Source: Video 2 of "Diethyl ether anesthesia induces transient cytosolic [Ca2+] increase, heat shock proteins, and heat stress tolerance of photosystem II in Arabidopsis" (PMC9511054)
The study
The authors expose whole Arabidopsis plants to vapour of the general anesthetic diethyl ether (15%) and examine gene expression, proteins, cytosolic calcium, photosynthesis and membrane permeability.

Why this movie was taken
It is the control for a calcium recording. The plant is a 6–7-week-old transgenic Col-0 carrying APOAEQUORIN under the 35S promoter, but it was not sprayed with coelenterazine, the cofactor needed to form the light-emitting calcium reporter aequorin. Any light is therefore not from reconstituted aequorin; the caption says a possible signal would indicate reactive oxygen species. One whole rosette is filmed in a dark room with a cooled CCD camera in photon-counting mode, 5 min acquisition per frame. Green is taken to be a display colour for luminescence (not stated). The printed clock runs from -00:10 to 02:30, read as h:min. The caption puts ether application at time point 1 min. No scale is given.

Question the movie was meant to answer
Without coelenterazine, does light emission from the rosette change around and after ether application, and if so when and where?

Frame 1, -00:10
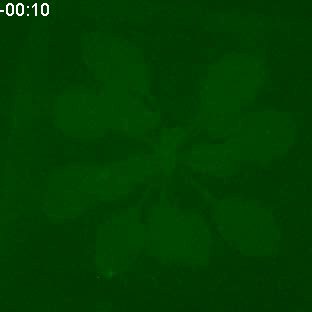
The rosette is resting in the dark before ether arrives, giving off almost no light. Its leaf blades radiate on petioles from a short central stem and rise only slightly above the background; the crown, where young tissue and petioles overlap, stands about a quarter further above it. The cells should make apoaequorin, but without coelenterazine this protein cannot turn a calcium rise into light, so the glow says nothing about calcium.

What remains is the plant's own chemistry. In plants generally, reactive oxygen species from chloroplasts, mitochondria and membrane oxidases are held down by antioxidants. When they oxidise membrane lipids, the products include excited carbonyls and singlet oxygen, which emit very weakly, often by passing energy to chlorophyll. Recently lit leaves also emit delayed fluorescence as charges recombine in photosystem II; in Arabidopsis it subsides within about 5 to 15 min of darkness (PMC535552, PMC7345010). Either could supply this baseline, as could stray light reflected by the leaves; one frame cannot separate them.

Emission is fairly even across the blades, consistent with low, steady oxidation. There are two exceptions: a bright spot at the tip of one lower leaf, and a fainter patch near the end of the inner left leaf, whose brightest part is nearly twice as far above background as the rest of that blade. Both could be local injury or ageing, and both are present without ether.

Ether dissolves into membranes, so the test is whether disturbing them and their electron transport raises oxidative light above this baseline.

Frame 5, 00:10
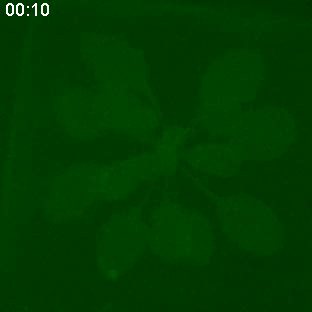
The rosette has not visibly responded to ether in roughly the first nine minutes. Its blades and crown stay within about a tenth of their pre-ether contrast, and the lower leaf-tip spot and the fainter patch on the inner left leaf persist without brightening or spreading, as expected of local conditions that predate the ether. The companion recording of a coelenterazine-sprayed plant shows what a response looks like: by this same clock time its leaf light has risen three- to fourfold.

Ether is small and lipid-soluble, so it has probably begun entering through stomata and dissolving into cell membranes. If so, early membrane disturbance is not yet producing detectable oxidative light. Either reactive oxygen is not rising, antioxidants are containing it, or lipid oxidation has yet to build up. A brief, weak burst could also be lost in a 5 min exposure.

The glow's steadiness over 20 minutes argues against rapidly fading delayed fluorescence as its main source. Steady oxidation remains possible, but faint straight edges outside the plant suggest that stray light contributes.

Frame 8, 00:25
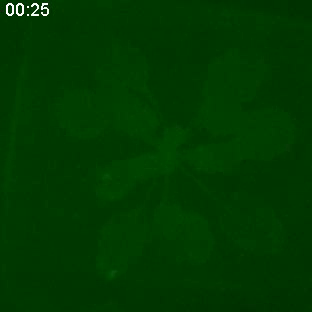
The rosette still shows no general oxidative burst some 24 minutes into ether; most outer blades have instead dimmed since 00:15. The upper, left and lower blades lose about a third to a half of their contrast, and the farthest part of the lower-left group has nearly merged with the background by 00:25, while the crown and the inner right blade stay within about a tenth of their earlier level. Compression probably sharpens these losses, so the outlines do not map where leaf chemistry changed.

Delayed fluorescence explains this poorly: the plant has been dark for at least half an hour, longer than that emission normally lasts in Arabidopsis, and the fading follows a steady start. Falling oxidation, an ether effect on chloroplasts, or less light reflected from the outer blades would look similar, and without an ether-free plant these cannot be separated.

Two small sites do not follow the blades. The leaf-tip spot persists, and so does the patch near the end of the inner left leaf, which looks clearer from 00:15 mainly because the tissue around it dims; its own level has not risen. Both are probably local oxidation in injured or ageing tissue, and nothing here shows that ether promotes either.

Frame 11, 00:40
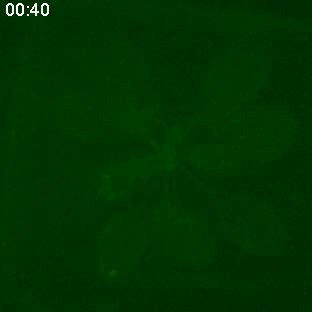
The rosette still mounts no general oxidative burst about 39 minutes into ether. Stained leaves in another study of ether-fumigated Arabidopsis showed superoxide at 30 min (PMC5430555); if that happens here, it makes no detectable extra light. The blades lose a little more contrast until 00:35, and by 00:40 plant and surroundings have darkened together. The straight edge outside the plant fades too, so declining stray light explains at least part of the dimming.

The inner left leaf now stands out along its outer margin. A second spot shows at the lower edge by 00:30, and by 00:35–00:40 a faint broken rim links it to the older patch. The lower margin stays as far above background as before ether while the blade behind it dims, so the rim is tissue that keeps its light, not tissue that gains it. Steady lipid oxidation in older or damaged marginal cells would fit; an ether effect is not needed. The leaf-tip spot persists without spreading.

The upper right blade has also begun to move, its outer edge shifting slowly away from the crown from about 00:25 while its neighbours stay in place. Arabidopsis leaves reposition through the day and night (PMC11213255), so this may be an ordinary leaf movement; a loss of turgor under ether is another possibility.

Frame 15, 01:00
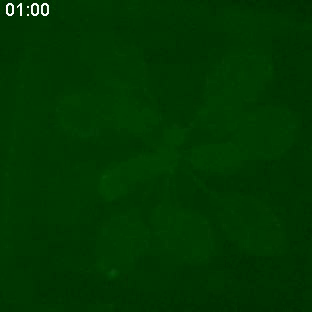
The rosette's dimming has stopped about an hour into ether, and its blades now stand out slightly more from the background. The gain is barely above flicker: the upper and lower right blades regain outlines between 00:50 and 01:00 while their own brightness hardly changes, and the crown loses a little contrast. This does not establish a rise in leaf oxidation.

The upper right blade keeps swinging outward until about 01:00, both of its edges moving the same way, by roughly one-twentieth of the distance from crown to blade. The crown, the leaf-tip spot and most other blades hold their places, so this is one leaf moving, not a shift of the whole plant. The petiole is probably still reorienting; whether ether or simple darkness drives it cannot be told from one plant.

The inner left leaf gives the clearest pattern: its broken rim joins into a band around the leaf end by 00:50 and remains so at 01:00. The margin is no further above background than before ether, whereas the blade behind it has lost about a quarter of its contrast. Marginal cells therefore probably keep a steady oxidation that the dimmer interior now reveals. The older leaf-tip spot persists without spreading, so it probably remains a separate, pre-existing injury.

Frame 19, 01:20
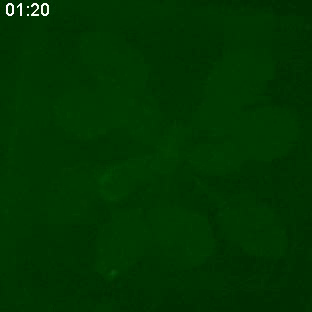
About 79 minutes into ether, the rosette still shows no sustained oxidative burst. All the blades, with the crown and petioles, stand out most clearly at 01:05–01:10, then soften again by 01:20. That contrast comes from the surroundings darkening more than the plant does; the blades darken slightly too, so this is no rise in reactive oxygen. The farthest lower-left blade, almost lost since 00:25, reappears in the same frames, which suggests that its disappearance was partly a limit of the recording. In ether-fumigated Arabidopsis elsewhere, hydrogen peroxide stained strongly at 1–2 h (PMC5430555, a different dose); any such build-up here brings no detectable light. Because crown and blades became clearer together, a rise confined to the blades now looks unlikely.

The inner left leaf keeps its marginal crescent, strongest at the upper spot, as its interior falls to about two-thirds of its starting contrast. Oxidation there is probably continuing without spreading inward, as expected if only vulnerable marginal cells are affected. The old leaf-tip spot persists, still confined, so ether has not visibly made it spread. The upper right blade has stopped moving and holds its new position.

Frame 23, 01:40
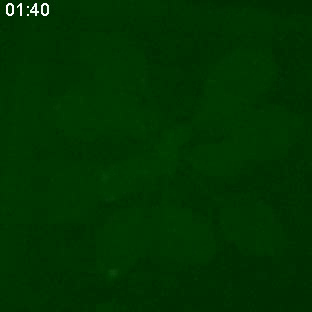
About 99 minutes into ether, the rosette still shows no oxidative burst. Blades, petioles and crown separate clearly from their surroundings from 01:25 to 01:35 and then blur again by 01:40, a second swing like the one around 01:05. Plant and surroundings darken together at 01:25 and brighten together at 01:40, the surroundings by more, so this probably reflects background light or recording rather than bouts of reactive oxygen. What it does support is a weak plant signal shared by all green tissues, emitted or reflected, too even to reveal a site where ether acts.

The inner left leaf is the exception, and its margin is losing light. The crescent weakens after 01:20, leaving mainly the upper spot and a fainter one at the lower edge. I had called this a continuous band; two persistent foci with a weak, variable link now fit better. Oxidisable lipid there may be running out, or antioxidants catching up, though the drop is close to flicker. The old leaf-tip spot stays confined, consistent with a lasting local injury.

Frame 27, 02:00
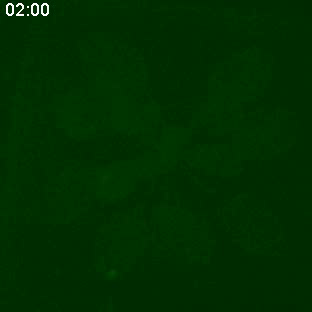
The rosette still shows no oxidative burst about two hours into ether. Blades, crown and surroundings are darker at 01:45, recover at 01:50 and 01:55, and dim again by 02:00. Because tissue and background move together, this is no evidence that reactive oxygen rises and falls throughout the plant. The leaves keep only a weak excess over their surroundings, so any oxidation from ether in their membranes remains below what this recording can resolve.

The inner left leaf shows its marginal crescent again at 01:50–01:55, linking the upper and lower foci, before it softens at 02:00. That return weakens my suggestion that lipid was running out or antioxidants were catching up; weak, continuing marginal oxidation near the detection limit fits better. The old leaf-tip spot persists without spreading, still behaving as a local, pre-existing lesion.

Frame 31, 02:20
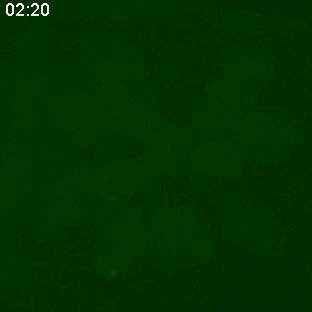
About 139 minutes into ether, the rosette still shows no oxidative burst. Blades and surroundings brighten slightly together at 02:05, dim at 02:10 and recover by 02:15-02:20, so this is shared background rather than leaf chemistry. If ether is still disturbing membranes, antioxidants are probably keeping lipid oxidation low, or its light is too weak to detect.

The inner left leaf keeps its upper marginal focus in every frame, though it now stands only about two-thirds as far above background as before ether. The lower one is weaker and hard to see in places, with no clear change of its own, and the link between them is barely resolved, so my idea of oxidation continuing along the whole margin is not secure. The old leaf-tip spot has lost perhaps a fifth and does not spread, so neither site is seeding a wave of reactive oxygen into neighbouring tissue.

Such endurance is unlike a fresh wound: crushed Arabidopsis leaves imaged elsewhere in 5 min exposures faded to very low levels within 20 min (PMC535552). An old lesion or ageing cells with slow, steady oxidation fits better, and a reflective spot is not excluded.

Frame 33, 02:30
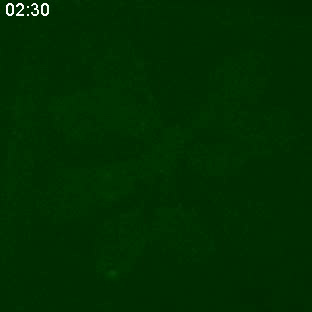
The rosette ends the recording, about 149 minutes into ether, without a detectable oxidative burst. Its blades and crown at 02:25 keep about half the contrast they had before ether; at 02:30 the lower right blade almost disappears and the other right-hand blades blur as the surroundings darken too. So abrupt and patchy a loss fits compression better than leaf chemistry shutting down.

On the inner left leaf, both marginal foci are visible at 02:25 and soften into a faint patch at 02:30, the upper one still a little above its blade. It and the old leaf-tip spot were both there before ether and both last to the end, so local lesions or ageing tissue independent of ether remain the likeliest explanation for them.

Without coelenterazine, then, ether brings no clear, rosette-wide light. In the companion recording with coelenterazine, leaf light rose three- to fourfold at 00:10–00:15 and was back near its starting level by about 00:50, a window in which this plant only dimmed. That rise therefore most likely comes from calcium acting on aequorin. Reactive oxygen could still rise unseen, because lipid oxidation emits very few photons.

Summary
The rosette's cells should make apoaequorin, but without coelenterazine it cannot report calcium. Any plant light must come from other chemistry: typically excited carbonyls and singlet oxygen from lipid oxidation, or briefly delayed fluorescence from photosystem II. Ether probably dissolves into membranes and could increase oxidation, while antioxidants oppose it.

Before ether (-00:10), blades stood slightly above background and the crown a little more. No burst followed by 00:10; most outer blades lost a third to a half of their contrast between 00:15 and 00:25 while the crown held. From about 01:00, tissue and surroundings fluctuated, largely together, and at 02:25 the blades kept about half their starting contrast. The surroundings also darkened by about a fifth, which they did not do in the companion recording with coelenterazine, so falling stray light explains part of the dimming. Delayed fluorescence is unlikely, since in Arabidopsis it ends within about 15 min of darkness (PMC7345010).

Two local sites were present before ether and lasted to the end: a lower leaf tip, and a focus near the end of the inner left leaf. The second leaf's margin looked like a crescent from 00:35–00:40, clearest at 00:50–01:20, because the blade behind it dimmed while the margin kept its level. Local lipid oxidation in damaged or ageing cells is my guess for both. The upper right blade slowly swung outward between about 00:25 and 01:00.

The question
The rosette shows no clear increase in light during or after ether, plant-wide or local; its blades instead dim overall. The inner left margin becomes more conspicuous but no further above background than at -00:10, and its upper focus later fades to about two-thirds.

The movie therefore answers well for strong light. In the companion plant with coelenterazine, leaf light rose three- to fourfold at 00:10–00:15 and was near its starting level again by about 00:50, while this plant showed nothing comparable; that supports aequorin, and so calcium, as the source. It cannot exclude weak or brief reactive oxygen changes. Ether-fumigated Arabidopsis elsewhere stained for superoxide at 30 min and hydrogen peroxide at 1–2 h (PMC5430555), and such changes might emit too little to see here. There is one plant and no ether-free comparison.

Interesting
1. The inner left leaf's margin keeps its light while the rest of the blade dims. Marginal cells may sustain oxidation that ether neither starts nor increases. Confidence: moderate that the crescent is real, low for its cause. Test: quantify raw photon counts in ether- and air-treated plants, then map lipid peroxides and cell death there.

2. One lower leaf tip emits from before ether until the end without spreading, far longer than the roughly 20 min for which a fresh crush wound glowed in similar 5 min exposures (PMC535552). A stable lesion or senescing patch could sustain oxidation without recruiting its neighbours. Confidence: high for persistence, low for cause; a reflective or contaminating spot remains possible. Test: inspect the tip, stain for dead cells and peroxide, and compare old and fresh small wounds with and without ether.

3. The upper right blade moves outward by about one-twentieth of its distance from the crown, then stops, while most other blades hold still. It may be ordinary leaf repositioning in darkness or a turgor change under ether. Confidence: high that it moves, low for cause. Test: infrared time-lapse of leaf angles in ether- and air-treated plants in the dark.

4. The outer blades dim more than the crown in darkness. Less reflected stray light is a likely part of this; falling oxidation is possible. Confidence: low that it is biological. Test: vary dark adaptation, use spectral filters, and include a non-living leaf replica.

